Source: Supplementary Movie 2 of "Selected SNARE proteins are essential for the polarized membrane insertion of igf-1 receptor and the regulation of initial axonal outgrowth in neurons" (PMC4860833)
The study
The authors use cultured hippocampal pyramidal neurons from fetal rat brain to ask which SNARE proteins, the membrane fusion machinery, take part in early axon outgrowth and in delivering the IGF-1 receptor to the cell surface.

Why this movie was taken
It is one of a pair comparing growth cones of neurons expressing wild-type Syntaxin6 (Movie 1) or Syn6cyto, a cytosolic, dominant-negative form of Syntaxin6 (this movie, according to the text; the file itself carries no label). The neuron also expresses IGF-1 receptor tagged with GFP, the signal expected here; Syn6cyto is tagged with RFP. Cells were deprived of growth factors for 4 h, then imaged in medium with 20 nM IGF-1. TIRF microscopy shows only fluorescence close to the coverslip-facing membrane. One panel; the colours look like an intensity scale, blue low to red high, but no key is given. Methods state 2 frames per second for 2 min, while a figure legend states 0.2 s intervals, so timing is uncertain. The scale bar is unlabelled (2 µm in the related figure).

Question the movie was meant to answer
How do vesicles carrying the IGF-1 receptor behave at the growth cone membrane when Syn6cyto is expressed, and how often do they fuse with it?

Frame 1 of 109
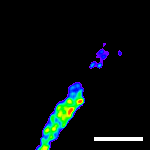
The neuron is displaying the end of a neurite, where a growth cone adds the membrane needed for elongation. In developing neurons generally, vesicles made in the cell body travel along microtubules to the growth cone and fuse there. Some carry the IGF-1 receptor; at the surface it binds IGF-1 and signals through PI3K, which promotes further membrane addition and axon specification. Fusion requires SNAREs on the two membranes to zip together. Syntaxin6 is best known at the trans-Golgi network and endosomes. Its cytosolic fragment lacks a membrane anchor, so it can probably occupy partner SNAREs without driving fusion. The experiment asks whether receptor vesicles still arrive, dock and fuse.

Receptor-GFP is already plentiful near the adherent membrane, concentrated in discrete spots along the shaft and its widened distal part and dimmer toward the tip. The spots, roughly 0.2–0.4 µm if the bar is 2 µm, could be single vesicles blurred by diffraction, vesicle clusters, endosomes or receptor patches in the plasma membrane. Weak islands beyond the tip probably belong to the thin growth cone periphery, linked by membrane too dim or too far from the coverslip to register. One frame cannot show fusion: that would need a spot to brighten, then spread and fade.

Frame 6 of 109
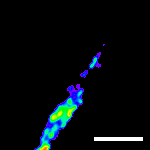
Receptor-carrying compartments are still reaching the membrane-adjacent zone of this growth cone, so Syn6cyto, if expressed here, has not abolished their supply. At the tip of the widened region, one spot appears by frame 2, peaks in frame 3 and fades almost in place by frame 6. It lasts about 2 s at 2 frames per second, or under 1 s at 0.2 s intervals. A vesicle probably approached the membrane and then withdrew. No clear outward spread of receptor accompanies the fading, so fusion is not shown, though sampling this coarse could miss it.

The larger change is just behind it. Two foci, one on each edge of the front, are both very bright at frame 4 and drop together at frame 5, the outer one by more than half. A shared cause, such as the front lifting slightly from the coverslip, fits this better than two independent fusions. It is not a loss of focus across the whole growth cone, because receptor nearer the neck brightens in the same frame.

Farther out, receptor gathers by frame 5 into an elongated structure aligned with the neurite, perhaps a tubular endosome or several vesicles lined up on a microtubule. Faint intermittent signal between it and the shaft supports the earlier idea that thin membrane links them.

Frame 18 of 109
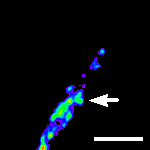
Toward the rear of the widened region, a receptor compartment stays near the membrane longer than any other so far. It is the brightest focus of the growth cone through frames 7–11, dips at 12, returns as a broader patch at 13 and has weakened by 16 without a halo. A dwell of several frames fits vesicles held or clustered there better than one rapid fusion.

At the front outer edge, where the authors' arrow appears at frame 18, another compartment is the better fusion candidate. Apart from a brief return at frame 9 it is dim through 11, then strengthens from 12 and peaks at 15. By frame 18 its peak has fallen by nearly half while signal fills the gap toward the neighbouring spot. Brightening suggests a vesicle moving closer to the membrane, and peak loss with broadening is what receptor diffusing out after fusion would give. However, two adjacent compartments shifting or overlapping could look similar, so a continued spread and fade is needed.

In the distal periphery, receptor forms a chain of foci at frames 7–12 and thins from frame 14. Separate vesicles or patchy thin membrane now fit better than the stable tubule suggested earlier.

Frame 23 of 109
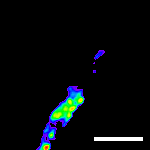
A receptor-carrying compartment at the arrowed edge of the growth cone has now completed a stronger cycle. It brightens abruptly at frame 19, peaks at frame 20, stays high but compact at frame 21, and drops sharply by frame 22, so the dimming by frame 18 was not the end of the event. The rise fits a vesicle coming closer to the membrane, and the sudden loss fits either fusion or withdrawal. Full release of receptor into the membrane should leave a widening halo, but signal around the site falls together with the focus, and more than half of its peak brightness remains in place at frames 22–23. Partial or transient fusion, or departure of one vesicle from a cluster, is therefore also possible; a very fast spread could be over between frames. The arrow is shown for five frames centred on the peak at frame 20 and is gone by frame 23, so the authors probably count this rise and fall as one event.

Behind this site, receptor gathers into several brighter foci by frames 21–23. Discrete foci suggest vesicles collecting near the membrane rather than receptor diffusing from the arrowed site. Signal in the distal periphery rises briefly, then weakens.

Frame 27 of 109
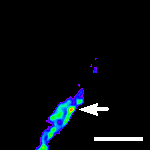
Receptor-carrying compartments keep changing their position or depth at this growth cone, and the new arrow picks out a different compartment on the same edge, just behind the earlier marked one. This focus is already present at frame 23, weakens at 24, peaks at 25, dips at 26 and is strong again at 27. It stays compact, so at frame 27 its receptor has not visibly spread into the membrane. A vesicle held near the surface while its depth varies, or successive vesicles using one site, would both fit; fusion may follow but is not yet shown.

The earlier marked focus fades over several frames without a halo, which probably favours gradual withdrawal over abrupt fusion there. A proximal focus flares at frame 25 and collapses at 26. Many foci dim together then, so focus or illumination may contribute, but only the arrowed one recovers fully, so its loss is probably partly real.

In the neck, one focus becomes two by frame 27 along a more continuous receptor signal, consistent with continued supply from the shaft.

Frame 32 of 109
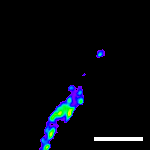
A receptor compartment at the arrowed site now gives the closest match to fusion so far. It peaks at frame 29, broadens at 30 and drops sharply at 31, within about 1 s at 2 frames per second. Neighbouring foci brighten at frame 31, so a general loss of focus or illumination does not explain the drop. A fusing vesicle would release receptor to diffuse into the plasma membrane, but here the broadening runs mainly along the edge toward the shaft, without an even halo. By frame 32 an elongated focus is bright again slightly behind the site, so a vesicle sliding away, or a second one arriving, remains possible.

Just ahead, another edge focus flares at frame 31 and falls back to a compact spot by 32, more like a brief approach than full fusion. Receptor in the neck resolves into separate foci with dim gaps, suggesting discrete carriers rather than uniform surface receptor. A peripheral spot brightens at frame 32, but its fate is unknown.

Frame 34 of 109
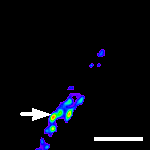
A receptor-carrying compartment has come up to the membrane at the base of the growth cone, where it joins the neck, on the edge opposite the earlier arrowed sites. It emerges at frame 33 as a modest focus, as the broad receptor band ahead of it dims, then becomes bright and compact by frame 34, when a new arrow appears beside it. That fits a vesicle moving closer to the coverslip, perhaps docking; with no spread yet, fusion is not shown. A weaker focus lies just ahead, level with the arrow, so which of the pair the authors mark is not yet clear.

The band's loss in one frame is probably vesicles withdrawing or dispersing, because the opposite edge focus stays bright. That focus remains compact and nearly in place, which weakens the case for full receptor release at the previous arrowed site, though a replacement vesicle could hide it.

In the shaft, a focus flares at frame 33 and collapses at 34 without a visible halo. The peripheral spot fades, with no clear sign of receptor delivery.

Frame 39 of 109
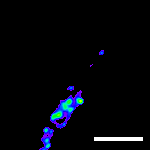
Two receptor compartments at the arrowed base of the growth cone trade brightness, then fade together, making this another ambiguous fusion candidate. The rear focus weakens at frame 35 while its neighbour just ahead brightens, reaching the strongest signal of this interval at frame 36. That forward focus is level with the arrow and peaks midway through the arrow's five frames, so it is probably the one the authors mark. The rear focus recovers at frame 37 and leads at 38. A vesicle moving back and forth, or two changing depth independently, would both fit.

From frame 36 to 38 the forward peak falls while receptor signal rises across the front half, as spread after fusion might produce; neither earlier marked site shows this. However, that signal resolves into foci and a strand along the opposite edge, and a dark gap persists right beside the site, where freely diffusing receptor should probably enter if adherent membrane were continuous there. By frame 39 a compact pair remains, so complete release is not shown. A front-edge focus brightens as the pair dims, arguing against a general focus loss.

Shaft foci brighten through frame 38 and separate by 39, consistent with continued vesicle supply.

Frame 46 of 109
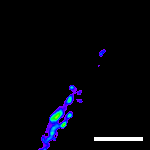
Receptor-carrying compartments on the two edges of the growth cone change places as the dominant pool, with no clear sign of net delivery into the membrane. The pair at the base strengthens again at frames 40–41, so its earlier fading was not complete release. It then collapses by frames 43–44 and returns as a compact focus at 45. Weak signal in the centre at 43–44 could be released receptor, but the return fits a vesicle changing depth, or a replacement.

On the opposite edge, receptor forms a bright streak by frame 43, which resolves at frames 45–46 into foci near fixed positions along the same line. This is probably a row of vesicles along a cytoskeletal track, or a tubular endosome fragmenting.

The front-edge focus, long-lived and nearly stationary, drops to faint patches at frame 46 while the base stays bright. This local loss fits fusion or withdrawal; no halo distinguishes them. In the neck, a compact focus gives way to a dimmer, continuous strand, so spreading needs the next frames.

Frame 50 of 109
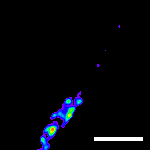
Receptor-carrying compartments are gathering in the neck and along one edge of the growth cone while others recede, so supply to the membrane-adjacent zone clearly continues. In the neck, receptor is diffuse at frame 47, then concentrates into a focus that strengthens through frame 50. Receptor already diffusing in the membrane would be unlikely to regather this way, so newly arriving or approaching vesicles fit better.

The front-edge focus lost at frame 46 returns, compact, at frame 47, but is faint again at 48–49 and only partly back at 50. Repeated loss and return at one place weakens the earlier fusion reading and fits a compartment changing depth or being replaced. Across from it, another focus flares at 47, then shrinks in place through 50. This gradual loss without a halo probably reflects withdrawal.

The best fusion candidate is the large compartment just ahead of the neck. It is strong at frame 49 and collapses by 50, leaving weak receptor signal that bridges to the opposite edge. Released receptor could produce that bridge, but this compartment also dimmed at 48 and recovered. The authors mark neither event.

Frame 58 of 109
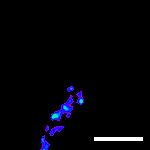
Receptor is now leaving the membrane-adjacent zone of this growth cone faster than it gathers, and the pool in the neck was transient. The neck focus weakens at frame 51, then separates into dimmer foci by 53, the brighter one nearer the shaft, and little remains by 54. This probably reflects vesicles withdrawing or moving back along the neurite, although the sampling cannot prove they are the same carriers.

At the front, one focus flares at frame 53, weakens at 54 and is faint by 55, when weak receptor signal fills the space behind it. Fusion could produce this sequence, but similar signal was already there, no halo clearly expands, and foci separated by dark gaps replace it by 57. Its neighbour on the other edge strengthens through frame 57, so a general focus loss cannot explain the dimming.

The row of foci along that edge breaks up by 55, arguing against a stable tubular endosome. Receptor returns weakly to the neck from frame 55, forms a compact focus with a strand ahead of it at 56, and thins again by 58, perhaps new arrivals that do not stay.

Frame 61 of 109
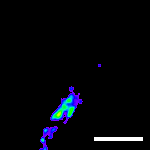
Receptor-carrying compartments return to the membrane-adjacent zone across the growth cone, so the net loss noted up to frame 58 was temporary. In the neck, a focus flares at frame 59 and declines through 61, while foci strengthen at the base, along the opposite edge and at the front by frame 60. A wave of supply from the shaft could produce this order, but the foci brighten largely in place, so vesicles already there moving toward the coverslip fit equally well.

The most fusion-like change is at the front edge, where a compact focus is strong at frame 60 and almost gone at 61, as weak receptor signal fills the gap behind it. Released receptor could produce that, although neighbouring compartments also broaden. The opposite-edge focus elongates as its peak falls, yet a dim gap persists beside it, which probably favours vesicle movement or a second carrier over free spread. The authors mark neither site.

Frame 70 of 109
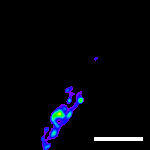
Receptor-carrying compartments keep returning to favoured sites at the growth cone edges, and a connected receptor pathway forms from neck to base. At the base, one focus peaks at frame 64 and drops at 65 while looking somewhat broader, as partial fusion might. It stays bright and confined through 67, however, so a vesicle or cluster changing depth fits better than full release.

The two front sites cycle out of step. The inner one flares at frame 62 and fades in place by 65, with a weak return by 67. The outer-edge one stays almost empty from 61 through 65, is back at 66 and bright at 67, dims by 69 and recovers at 70. Its loss at frame 61 is therefore weaker evidence for fusion than I suggested, although a gap of about five frames leaves time for a new vesicle to replace one that fused.

A shaft focus flares at frame 67, neck foci strengthen by 69, and receptor curves from neck to base around a dark gap at 70. This order would suit forward supply, though no single carrier can be followed. The curve looks more like a tubular endosome or aligned vesicles than a spreading fusion halo.

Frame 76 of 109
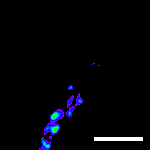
Receptor-carrying compartments are holding at the base and neck of the growth cone while the front sites weaken. The curved pathway seen at frame 70 breaks by frame 71 into a base pair and a separate neck focus, so aligned vesicles now fit better than the tubular endosome I also proposed.

At frame 73 the base pair dims as receptor signal broadens toward the neck and the opposite edge, as release into the membrane might look. A compact focus is bright again at the base by frame 74, however, which suggests that vesicles regrouped or changed depth, or that a replacement arrived. Across from it, a focus flares at frame 72 and becomes a dimmer streak along the edge at 73. This brief sequence could be fusion, but a carrier sliding along the edge fits too.

The neck focus weakens at frame 74 and is strong again by 76, while the front sites fade. That opposite behaviour argues against a general focus loss and probably reflects local withdrawal at the front with retention or resupply behind.

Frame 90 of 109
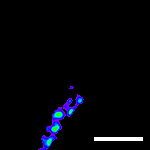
Receptor-carrying compartments at several separate sites flare together in this interval, then disperse and re-form near the same places. The base is strong at frames 77–79, dims at 80 and is bright again at 81 with a focus across from it on the opposite edge, joined by weaker receptor signal across the front half. Because this bridge appears while both foci are still bright and compact, it fits clustered vesicles or a connected endosome better than receptor released by fusion.

At frame 82 both front sites, the tip, the opposite edge and the neck are all bright together, most of them having risen since 81, while the strongest base focus weakens. Independent arrivals at so many sites in one frame are unlikely; the membrane or focal plane probably shifted and brought many compartments closer to the coverslip, though the base shows that part of the change is local. The inner front and opposite-edge foci collapse at 83, leaving a dim curved remnant, and the outer front follows by 84. Fusion could do this, but no widening halo is evident and a shared change in depth explains it more simply.

A compact focus is back on the opposite edge by 86, while both front edge sites stay weak through 88 and the outer one partly returns by 90. Repeated return to the same places probably reflects tethering or favoured delivery sites, without demonstrating fusion.

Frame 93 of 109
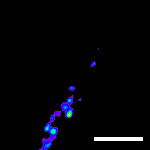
Receptor-carrying compartments are lost abruptly from two sites, first the base and then the front outer edge. The base focus, bright at frame 90, falls in one frame to a small dim focus slightly nearer the shaft at 91, becomes a faint, wider patch at 92, and leaves only a dim strand by 93. The late broadening could be receptor spreading after fusion, yet the patch is no wider than the compartment was at frame 90, and most of the signal went before it appeared. Retreat or dispersal of clustered vesicles is at least as likely.

The front outer-edge compartment strengthens from frame 90, is bright and compact at 92, and is reduced to a trace at 93. Rapid fusion would look like this at coarse sampling, but so would withdrawal: no halo remains, and the membrane around the site is dark. The opposite-edge focus becomes the brightest structure in the same frame, so a general focus loss cannot explain the drop.

The neck keeps discrete foci, consistent with continued supply, while weak receptor spots reappear in the distal periphery.

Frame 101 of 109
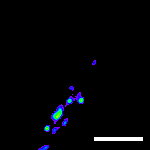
Receptor-carrying compartments keep reusing the same sites at the growth cone, and the base and opposite edge repeatedly alternate. The base dominates at frame 94, the opposite edge at 95–98 and the base again from 99. A carrier shuttling between them could explain this, but so could independent approach and withdrawal.

The closest match to fusion is at the opposite edge: its bright focus broadens at frame 98, with weak receptor signal bridging toward the base, then falls to faint patches in one frame at 99, and only a speck remains by 100. Spread then loss is what receptor release would give, yet the base brightens into a compact focus across a dark gap in the same frame, and a dim focus lies slightly shaftward by 101. Retreat or sideways movement therefore remains at least as likely.

The front outer-edge focus returns by frame 95, peaks at 98, fades to a faint spot by 100 and is bright at 101, weakening frame 93's loss as evidence for fusion. Receptor in the neck is strongest at frame 96; a rod there at frame 100 dims by 101 as a compact focus strengthens beside it, probably separate vesicles changing depth.

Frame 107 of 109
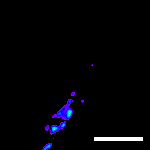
Receptor-carrying compartments keep trading places between the base and the opposite edge, now joined by receptor signal across the space between them. The base weakens at frame 103 and is a broad, dim patch by 104 as the opposite edge strengthens; the base leads again at 105, and the opposite edge at 107. The dim spread at frames 104 and 107 resembles receptor released by fusion, but the first gave way within one frame to a compact base focus. Clustered vesicles or a connected endosome changing depth fit better; frame 107 is unresolved. The space that fills lies directly between the two foci, whereas the area on the shaftward side of the base, the dark gap of frame 39, stays dark, so receptor does not spread evenly from either site.

In the neck, the long-lived edge focus fades by frame 104, and receptor gathers beside it from 105, probably as another carrier arrives or approaches the membrane. The front outer-edge focus drops at 104, returns at 105 and is faint from 106, without a halo. The authors mark none of these sites.

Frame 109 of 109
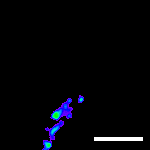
Receptor-carrying compartments are still gathering and dispersing at the same few sites as the movie ends, but in a much dimmer growth cone than at the start. The spread left unresolved at frame 107 now looks less like fusion: by frame 108 it has given way to compact foci at the base and opposite edge with a dark gap between them. The opposite-edge focus then collapses at frame 109 as weak receptor signal refills the gap and the base becomes the brightest site in the growth cone. Release into the membrane could start this way, but so could withdrawal or a shift of carriers toward the base, and the recording stops too soon to tell. The front outer-edge focus returns at 108, so its loss at 107 was temporary. In the neck, receptor draws out into a streak while a shaft focus strengthens, consistent with continued supply.

Overall, receptor vesicles still reach the membrane, but I saw no unambiguous fusion halo, and the authors mark only three sites, all by frame 38. In the companion Movie 1, of the same number of frames, they mark ten. That fits fewer fusion events with Syn6cyto, if it is present, but the same marked sites do not show an expanding halo there either, and one growth cone per condition cannot establish the effect.

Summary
The growth cone receives membrane vesicles from the shaft. SNARE-driven fusion would insert their IGF-1 receptors into the surface, where IGF-1 can bind them and promote outgrowth. Here, receptor-GFP compartments repeatedly appear, brighten, dim and return near the adherent membrane. At 2 frames per second the movie lasts about 54 s; at 0.2 s intervals, about 22 s.

Receptor begins as a nearly continuous signal with many foci (frame 1, 0 s). Compartments marked by the authors' arrows, at the front outer edge, just behind it and at the base, peak at frames 20, 29 and 36 (9.5, 14 and 17.5 s at 2 frames per second). Receptor concentrates in the neck by frame 50 (24.5 s), then disperses by 54. Afterwards the base, neck and both edges gain and lose receptor, sometimes together, as at frame 82 (40.5 s), probably as vesicles change depth or replace one another. By frames 90–109 (44.5–54 s), discrete foci remain in a dimmer growth cone, while the distal islands have largely disappeared.

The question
The movie answers this partly. Receptor compartments still reach the membrane-adjacent zone, persist or recur at a few sites, and disappear over one to several frames, so Syn6cyto, if present, has not abolished approach. The authors mark three sites, each for five frames centred on a brightness peak (18–22, 27–31, 34–38), and none afterwards. In Movie 1, also 109 frames, they mark ten. If the arrows are their counted events, fusion is rarer here.

The marks rest on brightening and loss rather than a visible halo: the marked foci I could measure in Movie 1 show no expanding ring either, so a missing halo does not by itself exclude fusion. Seven of nine there lose more than half their displayed brightness within two frames of the peak, whereas the three here keep about 55–65%. That would fit incomplete release, or vesicles that approach and stay, but the brighter surroundings and unknown display scale here could also produce it. Only the frame 36 event is followed by rising signal around it, and neighbouring foci contribute to that. Compact foci often return, so withdrawal or replacement remains possible. An effect of Syn6cyto requires confirmed expression, known timing and event counts from many growth cones.

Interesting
First, the front outer-edge focus recurs at almost the same place, within about 0.05 µm if the bar is 2 µm, and some signal is there in most frames. This could mark a tethering site or a stationary endosome. I am confident of the recurrence, not the cause. Labelling exocyst, adhesions and endosomes, with pHluorin-tagged receptor to report surface exposure, could separate these.

Second, total receptor signal on the display falls about sixfold, and most foci dim roughly two- to threefold along with the continuous signal and distal islands. Movie 1 falls about threefold. Photobleaching, made steeper by the display threshold, is the likeliest main cause; receptor internalization after IGF-1 or retraction from the coverslip could add to it. A membrane marker, bleaching controls and imaging without IGF-1 would test this. The dimming would also hide late events, so the absence of marks after frame 38 is weak evidence that fusion stopped.

Third, the base and opposite edge alternate strongly at the end (frames 94–109), with intermittent bridges, but show no such relation earlier. They might briefly exchange carriers or belong to one connected endosome; independent depth changes remain possible. My confidence in a link is low. Photoactivating receptor at one site, with faster imaging and Rab11 labelling, would show whether it reaches the other.

